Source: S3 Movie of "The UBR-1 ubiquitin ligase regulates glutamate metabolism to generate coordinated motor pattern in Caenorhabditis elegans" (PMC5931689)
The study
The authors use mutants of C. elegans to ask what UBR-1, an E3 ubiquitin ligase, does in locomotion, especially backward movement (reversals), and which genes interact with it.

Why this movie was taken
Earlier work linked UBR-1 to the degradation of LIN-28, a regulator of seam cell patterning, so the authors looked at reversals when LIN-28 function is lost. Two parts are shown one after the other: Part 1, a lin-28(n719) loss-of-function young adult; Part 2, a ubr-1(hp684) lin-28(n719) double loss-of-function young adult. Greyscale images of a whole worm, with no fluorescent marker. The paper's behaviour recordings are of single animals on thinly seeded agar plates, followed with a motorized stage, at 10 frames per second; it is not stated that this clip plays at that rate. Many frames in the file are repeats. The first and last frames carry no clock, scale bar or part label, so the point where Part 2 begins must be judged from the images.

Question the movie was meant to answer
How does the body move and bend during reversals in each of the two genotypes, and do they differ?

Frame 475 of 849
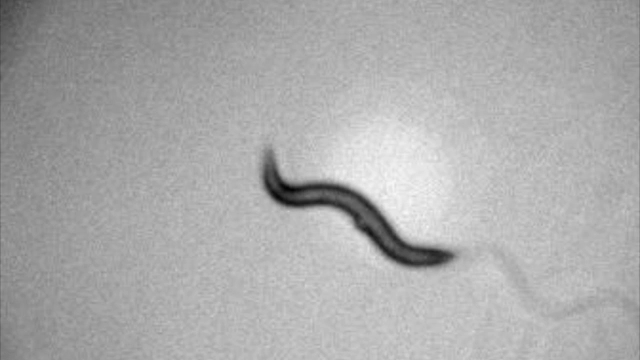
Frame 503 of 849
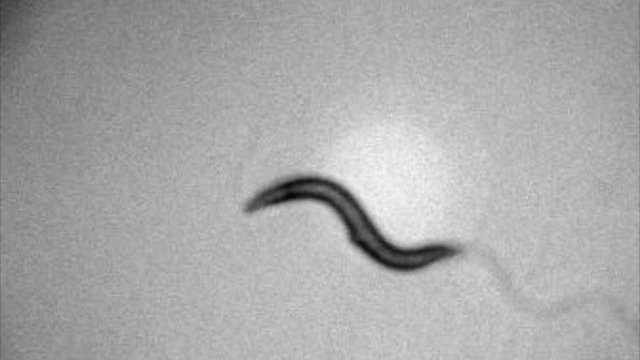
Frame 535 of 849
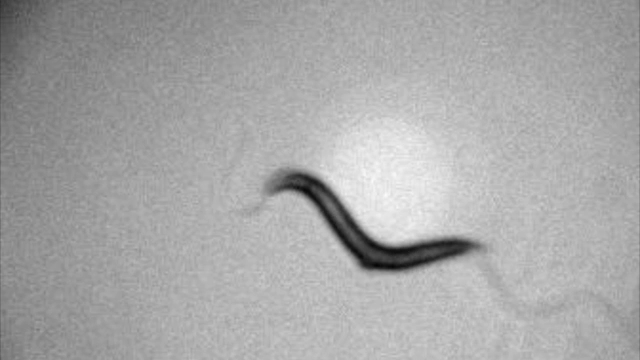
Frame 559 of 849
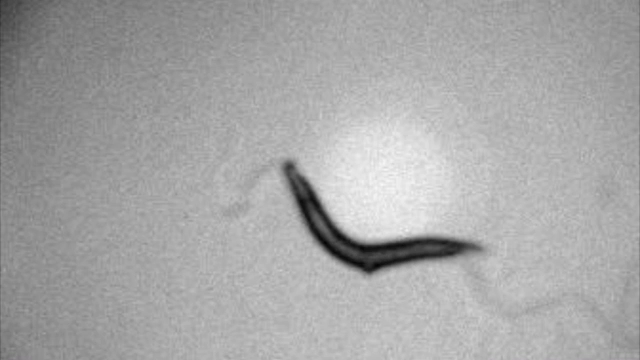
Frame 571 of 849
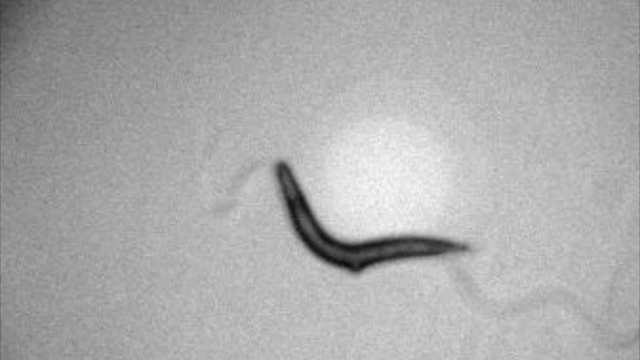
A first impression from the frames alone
The double mutant relays existing bends headward but barely generates new ones at the tail. Seen: the clear bends that travel headward in the first reversal (dorsal head, ventral mid-body, dorsal near-tail) were already present from forward crawling at 458-475. The bend formed after onset, the ventral one behind the vulva at 503-571, stays very shallow. The second reversal starts with the rear straight (694-708), and the new bends there (735-787) are again shallow. Known: A-type motor neurons are thought to act as local oscillators for backward crawling. Inference: stiffness may arise from weak generation of new posterior bends, with bend relay largely intact. That would also explain why the first reversal looks more flexible than the second: it inherited bends. It predicts that apparent stiffness depends on posture at reversal onset and on reversal length.

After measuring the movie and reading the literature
Backing mutant worm makes shallow tail bends
In one backing episode of this stiff mutant, bends left over from forward crawling kept their depth while the new tail bend was shallow, but across three clips of such mutants new and left-over bends did not differ clearly; what stood out was that control worms made deeper new bends.

A worm that switches to backing already carries bends from forward crawling. The first reader proposed that the ubr-1 lin-28 double mutant passes these toward the head well but can hardly make new ones at its tail.

The test this claim needs came out against it. I compared new and inherited bends as they passed the same point, three quarters of the way down the body. Over the three ubr-1-deficient clips, 3 of 5 new bends and 3 of 6 inherited bends were shallow (below 4 in curvature times body length). Two other positions gave no clear difference either. The numbers are small, and one animal per clip cannot settle it.

The observation itself is partly right. In the double's first reversal the inherited near-tail bend deepens from 3.8 to about 6, while the new tail bend peaks at 2.5 and then shrinks. The second reversal does start with a straight rear, and its first tail-side bend is only 1.7. But the last new tail bend reaches 4.1 at the tail tip, about as deep as in forward crawling. So the contrast is clear in 1 of 2 reversals. It does not repeat cleanly in either ubr-1 clip of the other movies: in S1 the first new bend (5.4) matches the inherited one (5.5), although the next is nearly skipped; in S2 a new bend reaches 5.7.

What separates the genotypes is simpler. Completed new bends at that position were at least 6 in 8 of 8 cases in wild type, got-1 and ubr-1;got-1, and in 0 of 5 in ubr-1-deficient clips. Nearer the tail, 2 of 11 control new bends were also shallow. Posterior bending fell within a reversal in 2 of 4 ubr-1-deficient reversals, not in all.

This is the defect the paper already reports: reduced bending in reversals, with posterior bins strongly affected, and loss of timing among posterior A motor neurons. Table 2 scores lin-28 loss as no rescue. That the timing defect flattens the bends in this movie is inference; no neurons were imaged here.

Left over as new is only the sorting of bends by age, with no clear effect. Posture at onset does explain why the double's two reversals look different: one began bent, the other straight. The strain table lists ubr-1(hp865), not hp684, with lin-28, so the allele is uncertain. Many reversals per genotype, scored by cycle and body position, would decide.

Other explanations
1. "Relay intact, new bends weak" (first reader). For: double reversal 1 (inherited 5.6, new 1.5 at s 0.75). Against: the pooled same-position counts; S1 inherited 5.5 and first new 5.4; S2 new 5.7; the double's 4.1 tail bend in reversal 2; and inherited bends as low as 0.1-1.8. About 15%.
2. Unreliable or skipped cycles at the tail, getting worse during a reversal. For: the skipped bend in S1; posterior RMS first to second half 3.7 to 2.2 (double, reversal 1) and 4.1 to 2.6 (S1). Against: it was flat in S2 (3.0, 3.0) and rose slightly in the double's reversal 2 (0.8 to 1.1). So 2 of 4 ubr-1-deficient reversals. About 25%; can coexist with the best explanation.
3. Slow or short reversals leave new bends unfinished. For: the double's wave is slow (0.33 L in 80 frames, against 0.39 L in 34 for lin-28, peak positions), reversal 2 is short, and the key value of 1.5 is at the window end. Against: the new bend at s 0.87 had peaked at 2.5 (f539) and declined. About 15%.
4. Dorsal/ventral bias: weak side ventral in the double; in S2 opposite to the later head coil, assumed ventral. Under 5%.
5. Segmentation artefact or repeated frames: unlikely; the same pipeline measured deep new bends in four control clips.

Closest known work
PMC5931689 (source, opened in passages) is nearest: same mutants, bending reduced in reversals with a posterior emphasis, and posterior A-motor-neuron synchrony. It averages over events. Left as new: only the inherited/new sorting, and that gave no clear difference.
PMC5780044 (opened in passages): A motor neurons are a chain of local reversal oscillators; after posterior ablation waves start further forward; DA9 is suggested as a leading oscillator. Ablation study; I saw nothing on ubr-1 in the passages read.
PMC12324394 (opened in passages): ubr-1 mutants swim with altered tail movement, likened by its authors to the reversal defect. Swimming, no bend tracking.
PMC11961118 (opened in passages): restates stiff backward bending and no lin-28 effect.
PMC8966088, PMC7986531, PMC6173582: abstracts only.

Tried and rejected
A softer claim from my first draft, that new tail bends are selectively unreliable, was dropped after the same-position test. A tracking and stage-registration script returned nothing; speed over the agar was dropped. Frames with abnormal midline length were excluded. In a check a 2.6 bend in S2 counted as new and the double's reversal-2 ventral bend as a 0.7 remnant; a check, with a stricter rule, puts both (as 1.6 and 0.5 at s 0.75) in the inherited class, so class labels of small bends depend on the rule. Parts after coiled turns were not used. Dorsal/ventral bias: no consistent side. Cross-movie wave speed not compared, as playback rates differ or are unstated. Six literature searches returned no title or opening on inherited versus new bends.

